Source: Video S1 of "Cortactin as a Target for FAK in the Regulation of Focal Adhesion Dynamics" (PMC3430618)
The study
The authors use FAK-null (FAK−/−) mouse embryo fibroblasts stably reconstituted with green fluorescent protein (GFP)-tagged FAK, either wild-type or carrying mutations in the kinase or proline-rich regions, and test how FAK and the actin-binding protein cortactin relate to focal adhesions (integrin-associated sites of cell attachment) and cell movement.

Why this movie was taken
It is the wild-type GFP-FAK reference for comparison with the mutants. Green is GFP-FAK, which the authors use as a marker of focal adhesions; there is no second marker. Single panel. Cells were plated sparsely on fibronectin-coated glass (2 µg/ml), serum starved for 12 h, then given growth medium with 50 ng/ml EGF and filmed during random migration (mitomycin-C was added to prevent division). Spinning disc confocal, 60X, one image every 2 min for 1 h; 30 sequential images. No clock or scale bar is visible in the frames supplied.

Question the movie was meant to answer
How does the distribution of wild-type GFP-FAK at focal adhesions behave over time in a stimulated cell, and how long do individual adhesions last?

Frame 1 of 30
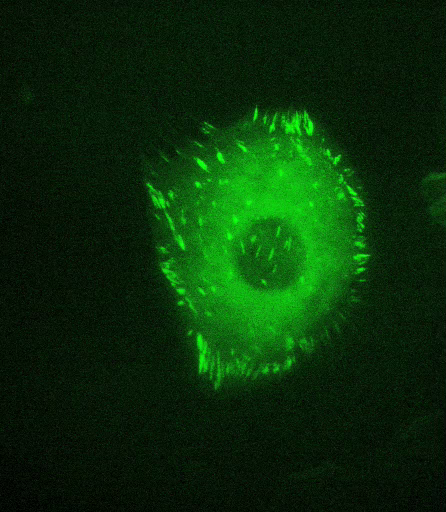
This fibroblast grips fibronectin through integrins, which cluster into focal adhesions that link the matrix to contractile actin bundles. FAK normally docks there through its C-terminal targeting domain, binding partners such as paxillin (PMC2246129). Once autophosphorylated, it recruits Src; its proline-rich regions bind SH3-domain proteins, in pull-downs including cortactin, which did not need that autophosphorylation (PMC3245448). In other fibroblasts, loss of FAK leaves large, stable adhesions that turn over slowly (PMC2270904), so the wild-type protein restored here sets the reference: how long does each adhesion keep its FAK in an EGF-stimulated cell?

The cell is well spread but has no single obvious front. GFP-FAK marks adhesions around nearly the whole margin, mostly short streaks pointing outward, as expected if each aligns with the actin pulling on it. They crowd at two protruding corners, probably sites of strong traction or recent extension. Along the straighter side between them, longer adhesions lie nearly parallel to the edge, perhaps following a peripheral actin bundle. Scattered plaques farther inward may be older adhesions the edge has left behind. Slim streaks across the nuclear shadow are most likely ventral adhesions beneath the nucleus. Much of the FAK is diffuse in the cytoplasm, brightest around the nucleus, where the cell is probably thicker; this is a pool available for exchange. One frame cannot tell growing adhesions from dissolving ones.

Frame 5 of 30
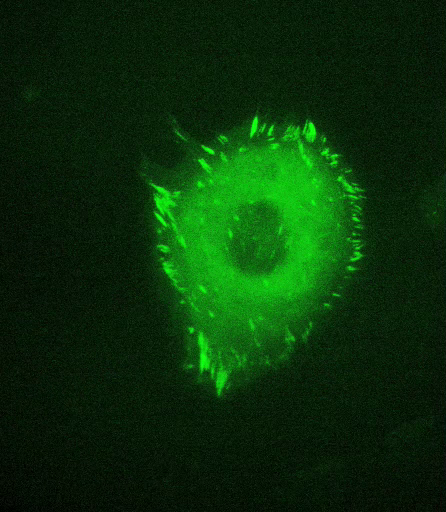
The cell has begun to contract and concentrate its grip at fewer sites. Over about 8 minutes the margin beside the left-hand corner pulls in between anchored points, becoming concave and leaving a thin FAK-bearing strand, probably a retraction fibre. Along the lower edge, the row of small adhesions fades while those at the lower corner gather into fewer, brighter wedges. Several streaks at the top thicken too. Myosin pulling on the remaining anchors could explain this, since tension enlarges adhesions in other fibroblasts, but force is not measured here.

The nucleus shifts toward the upper left and its shadow narrows, while two streaks near it stay put, supporting the earlier reading that these are ventral adhesions fixed to fibronectin. Most other streaks beneath it lose 40% or more of their contrast over about 6 to 8 minutes, whereas most plaques elsewhere under the cell keep theirs, so bleaching or a whole-field focus change cannot be the full reason. Some of these streaks are probably disassembling, but a local change in height where the nucleus moves could also dim them, so their lifetimes remain uncertain.

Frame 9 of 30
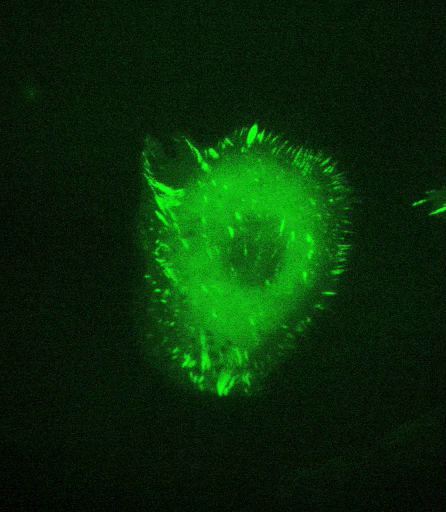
The cell is becoming polarised: it withdraws at the upper right while pushing out at the lower left. In the lower-left region a faint margin spreads beyond the old adhesion row, and small FAK-bearing dots appear there from about 2 minutes on, then multiply. These are probably nascent adhesions under a Rac- and Arp2/3-driven lamellipodium, which EGF could promote, though neither is labelled.

Across the cell, the large upper-right adhesion loses its FAK within about 4 to 6 minutes. A comb of thin streaks lines the receding edge, perhaps remnants of sliding or splitting adhesions, perhaps new ones. The thick adhesion at the top persists and shifts slightly inward, and the left corner keeps its wedge while FAK extends along the strands beside it. Adhesion lifetime thus differs by location.

The two ventral streaks beside the nucleus persist at full contrast. Beneath it, about half of the streaks that had dimmed regain FAK signal at or near their earlier places as the nucleus drifts back, so those probably changed height or lost FAK only in part, while the others stay dim and may have disassembled.

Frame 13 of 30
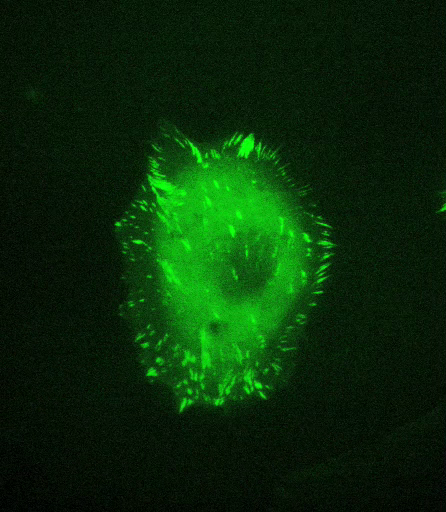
The cell now advances along its whole left flank while the upper right keeps withdrawing. A thin lamella spreads past the old left margin, and FAK dots appear beneath it within 2 to 4 minutes; some become short streaks by 8 minutes, as expected if nascent adhesions mature under actomyosin tension. Behind them, several old-margin adhesions fade while one lasts as a long band, though its FAK stands out less above the cytoplasm, so being overtaken by the front does not dictate a single fate. At the lower tip, the bright wedge gives way to smaller streaks as the edge pushes beyond it, and a new wedge forms at the advancing rim beside it within about 4 minutes.

On the retreating side, the comb thins and shifts inward with the edge, favouring sliding or rapid replacement; 2-minute sampling cannot separate them. The top adhesion also moves inward and frays into fingers, probably dragged by contraction as its integrin bonds turn over. Ventral streaks beside the nucleus hold both place and FAK throughout, so these adhesions outlast many peripheral ones. A further streak gains FAK beneath the nucleus within about 4 minutes, so the cell also builds adhesions far from any protruding edge.

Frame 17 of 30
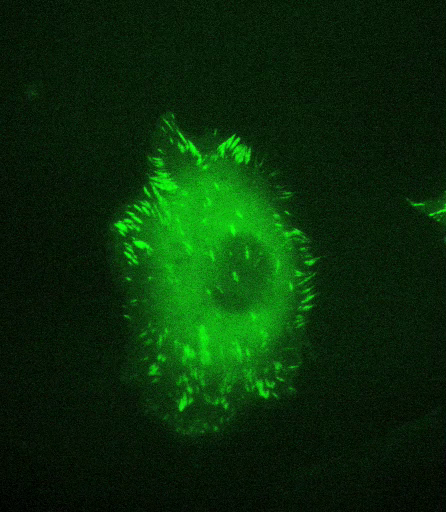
The fibroblast now concentrates its advance at the lower end. A thin lamella emerges over the middle of the interval, and FAK dots stud its rim by the end, again following the membrane within a few minutes, probably as nascent adhesions behind branched-actin growth. The original wedge at the lower tip loses its last distinct FAK, while the newer wedge beside it stays in place and stays bright as the edge passes it, so neighbouring adhesions overtaken by the same front can meet opposite fates.

At the left corner, dots and short streaks grow into a dense fan over about 6 minutes, consistent with maturation under tension. Other dots along the left flank fade without enlarging, and the long old-margin adhesion loses most of its FAK within 4 to 6 minutes. Nearby gains make bleaching alone an unlikely cause, so FAK is probably being lost locally.

The right edge withdraws with its streaks, while the top adhesion keeps splitting and shifting inward. The streak beside the nucleus has kept its FAK in every frame, for 32 minutes so far. Two streaks beneath the nucleus also stay fixed but are younger: one has been distinct for about 20 minutes, the other formed only about 14 minutes ago.

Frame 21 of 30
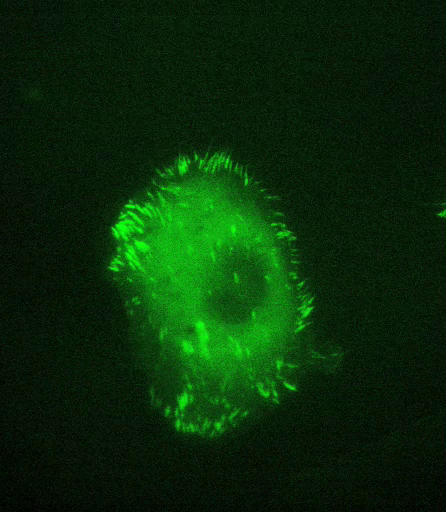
The cell now gives up its upper end and consolidates its grip at the left and below. The pointed corner at the top, still anchored for the first 2 minutes, collapses abruptly over the next 2. The concave edge beside it rounds into an arc lined by a comb of fine streaks, as expected if a few anchors gave way under tension and the remaining adhesions slid inward or re-formed.

At the lower front, advance nearly stops while the rim's FAK dots brighten into a dense arc, so the nascent adhesions are maturing as protrusion stalls. The left fan also thickens. In contrast, the flank between them loses its small adhesions; the denser cytoplasm in its lower part draws inward, but a thin outer margin stays where it was. A faint new protrusion with thin FAK streaks emerges at the lower right.

Of the two fixed streaks beneath the nucleus, one fades over about 4 to 6 minutes while the other persists, suggesting local loss of FAK rather than defocus alone.

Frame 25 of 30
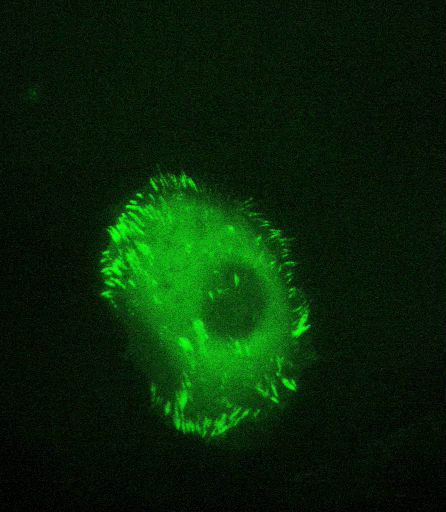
The cell continues to draw in its upper end, moving its nucleus toward the lower end. As the upper edge retracts, the right half of its adhesion comb thins and loses most of its FAK within about 6 to 8 minutes, while the left half moves inward but stays bright. The nuclear shadow shifts past the persistent streak beneath it, further evidence that this adhesion is bound to fibronectin; actomyosin contraction probably drives the shift. Another small streak gains FAK beneath the nucleus within about 4 minutes, so ventral adhesions are still being added.

The left fan widens as its margin edges outward and streaks appear farther down within 4 to 6 minutes. At the stalled lower front, dots lengthen into streaks pointing outward, consistent with maturation under tension. The flank between them clears its last small adhesions. The lower-right protrusion collapses within about 6 minutes, perhaps because its few thin adhesions could not stabilise it. Near it, streaks at the right margin consolidate into a bright wedge, while large inner plaques keep their FAK and creep slowly inward.

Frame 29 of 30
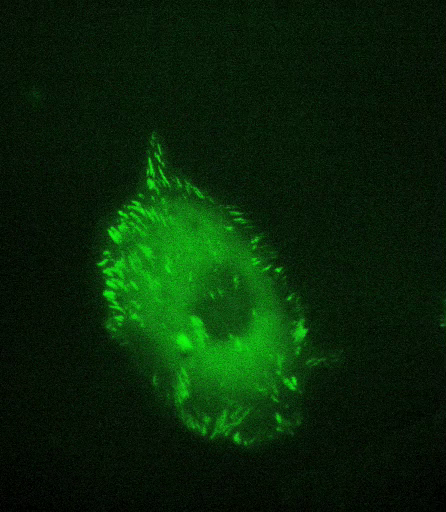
The cell reopens protrusion at an edge it had been withdrawing. A narrow, pointed extension grows from the top over about 4 to 6 minutes, most of it within a single 2-minute step, then nearly stops. FAK streaks appear inside it within about 2 to 4 minutes and run along its length, probably new adhesions aligning with actin bundles. EGF was added uniformly, so no external gradient fixes a front, and polarity is still shifting.

Below, advance resumes to the right of the stalled front, where a thin lamella gains FAK dots at its rim; the older arc loosens into streaks behind it. A slim protrusion with faint FAK also re-emerges at the lower right, while the left fan extends downward.

The upper-right edge keeps retracting, its streaks moving inward or being replaced. The right-hand wedge frays and dims in the last 2 minutes, yet the large inner plaques and the streak beneath the nucleus persist, so adhesion lifetimes remain strongly location-dependent.

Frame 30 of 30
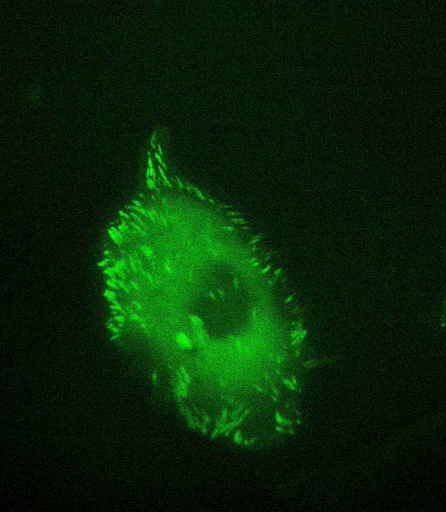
The cell keeps remodelling its edge while its inner anchors hold, so these last 2 minutes show short- and long-lived adhesions side by side. At the top, a faint veil of cytoplasm spreads beside the tip of the narrow extension, without distinct FAK dots so far. This is probably a small new lamellipodium caught before adhesions assemble, as membrane preceded FAK elsewhere in this movie.

At the lower right, the slim protrusion loses most of its already faint FAK streaks, again failing to stabilise. The right-hand wedge separates further into fine parallel streaks, consistent with splitting as FAK leaves, while a streak at the lower-right front broadens and brightens. Below the left fan, the faintest dot disappears but others sharpen into streaks at the margin, so the fan is still maturing and growing downward.

The large inner plaques and the streaks beneath the nucleus keep their places, although one of those streaks dims by about a third. One plaque and the ventral streak beside the nucleus can be followed back to the start, so these have held FAK for at least 58 minutes. Because filming ends with them intact, that is only a minimum, whereas many edge adhesions lost FAK within minutes.

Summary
This fibroblast moves by building integrin adhesions on fibronectin, probably loading them with actomyosin force, and releasing them elsewhere. GFP-FAK reports FAK's presence at each site, not its activity. At 0 min, adhesions ring a cell with no clear front. By 8 min the margin beside the left corner pulls in and grip concentrates at fewer sites. By 16 min the upper right withdraws while FAK dots multiply under new lamella at the lower left, and by 24 min the whole left flank advances. A lower lamella emerges before 32 min; its dots brighten by 40 min as advance stalls, then lengthen into streaks by 48 min. Meanwhile the upper corner collapses at about 36 min, and the nucleus shifts toward the lower left. After 48 min a narrow extension reopens the top and the lower front resumes advancing, so polarity stays unsettled. Throughout, dots under new edges either mature or vanish, retreating adhesions thin or split, and some ventral adhesions persist.

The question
Wild-type FAK relocates continually: it appears in dots within about 2–4 minutes of protrusion, concentrates in some as they enlarge, and leaves many edge adhesions over about 4–8 minutes. Frames 9, 13, 17 and 21 show assembly and maturation; frames 9, 17, 21 and 25 show loss. Other adhesions last far longer. One ventral streak beside the nucleus keeps FAK in all 30 frames (at least 58 minutes). A streak beneath the nucleus forms at about 16–18 min and survives to the end (about 40 minutes), while its neighbour fades after about 20–25 minutes. At least one front-born adhesion on the left flank and one wedge at the lower rim also last more than 34 minutes. This wide spread resembles NIH 3T3 fibroblasts, where most paxillin-labelled adhesions last under 10 minutes but many live longer (PMC3136503).

The movie answers distribution clearly but lifetime only partly. Two-minute sampling, focus changes and censoring at both ends limit lifetimes, and FAK loss need not mean complete adhesion disassembly.

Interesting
First, two large inner plaques descend from early adhesions at the lower corner and drift slowly inward, one by about half a nuclear diameter, without losing their FAK. One is present from the start, the other from about 8 min. Confidence in drift and identity is fairly high. They may be maturing toward a partly fibrillar state, since α5β1 integrin moves centripetally out of focal adhesions in other fibroblasts (PMC7328166), but retained FAK fits a focal adhesion sliding inward equally well. Tensin and active α5β1 co-labelling with FRAP could test this.

Second, the retreating edge keeps a comb of fine streaks while moving far inward. Adhesions may slide, or new ones may replace them. The thick top adhesion overlaps itself from frame to frame as it moves, favouring sliding or treadmilling there; for the fine comb the mechanism stays open. Photoconvertible FAK imaged by TIRF every few seconds would distinguish old from new protein, and paxillin would show whether the adhesion itself persists.

Third, the late upper extension ends close to where the earlier corner collapsed, within about a third of a nuclear diameter. Leftover retraction fibres or deposited matrix could guide re-spreading, but chance is possible; confidence is low. Membrane and fibronectin labels, then laser removal of residual fibres, could test this across many cells.

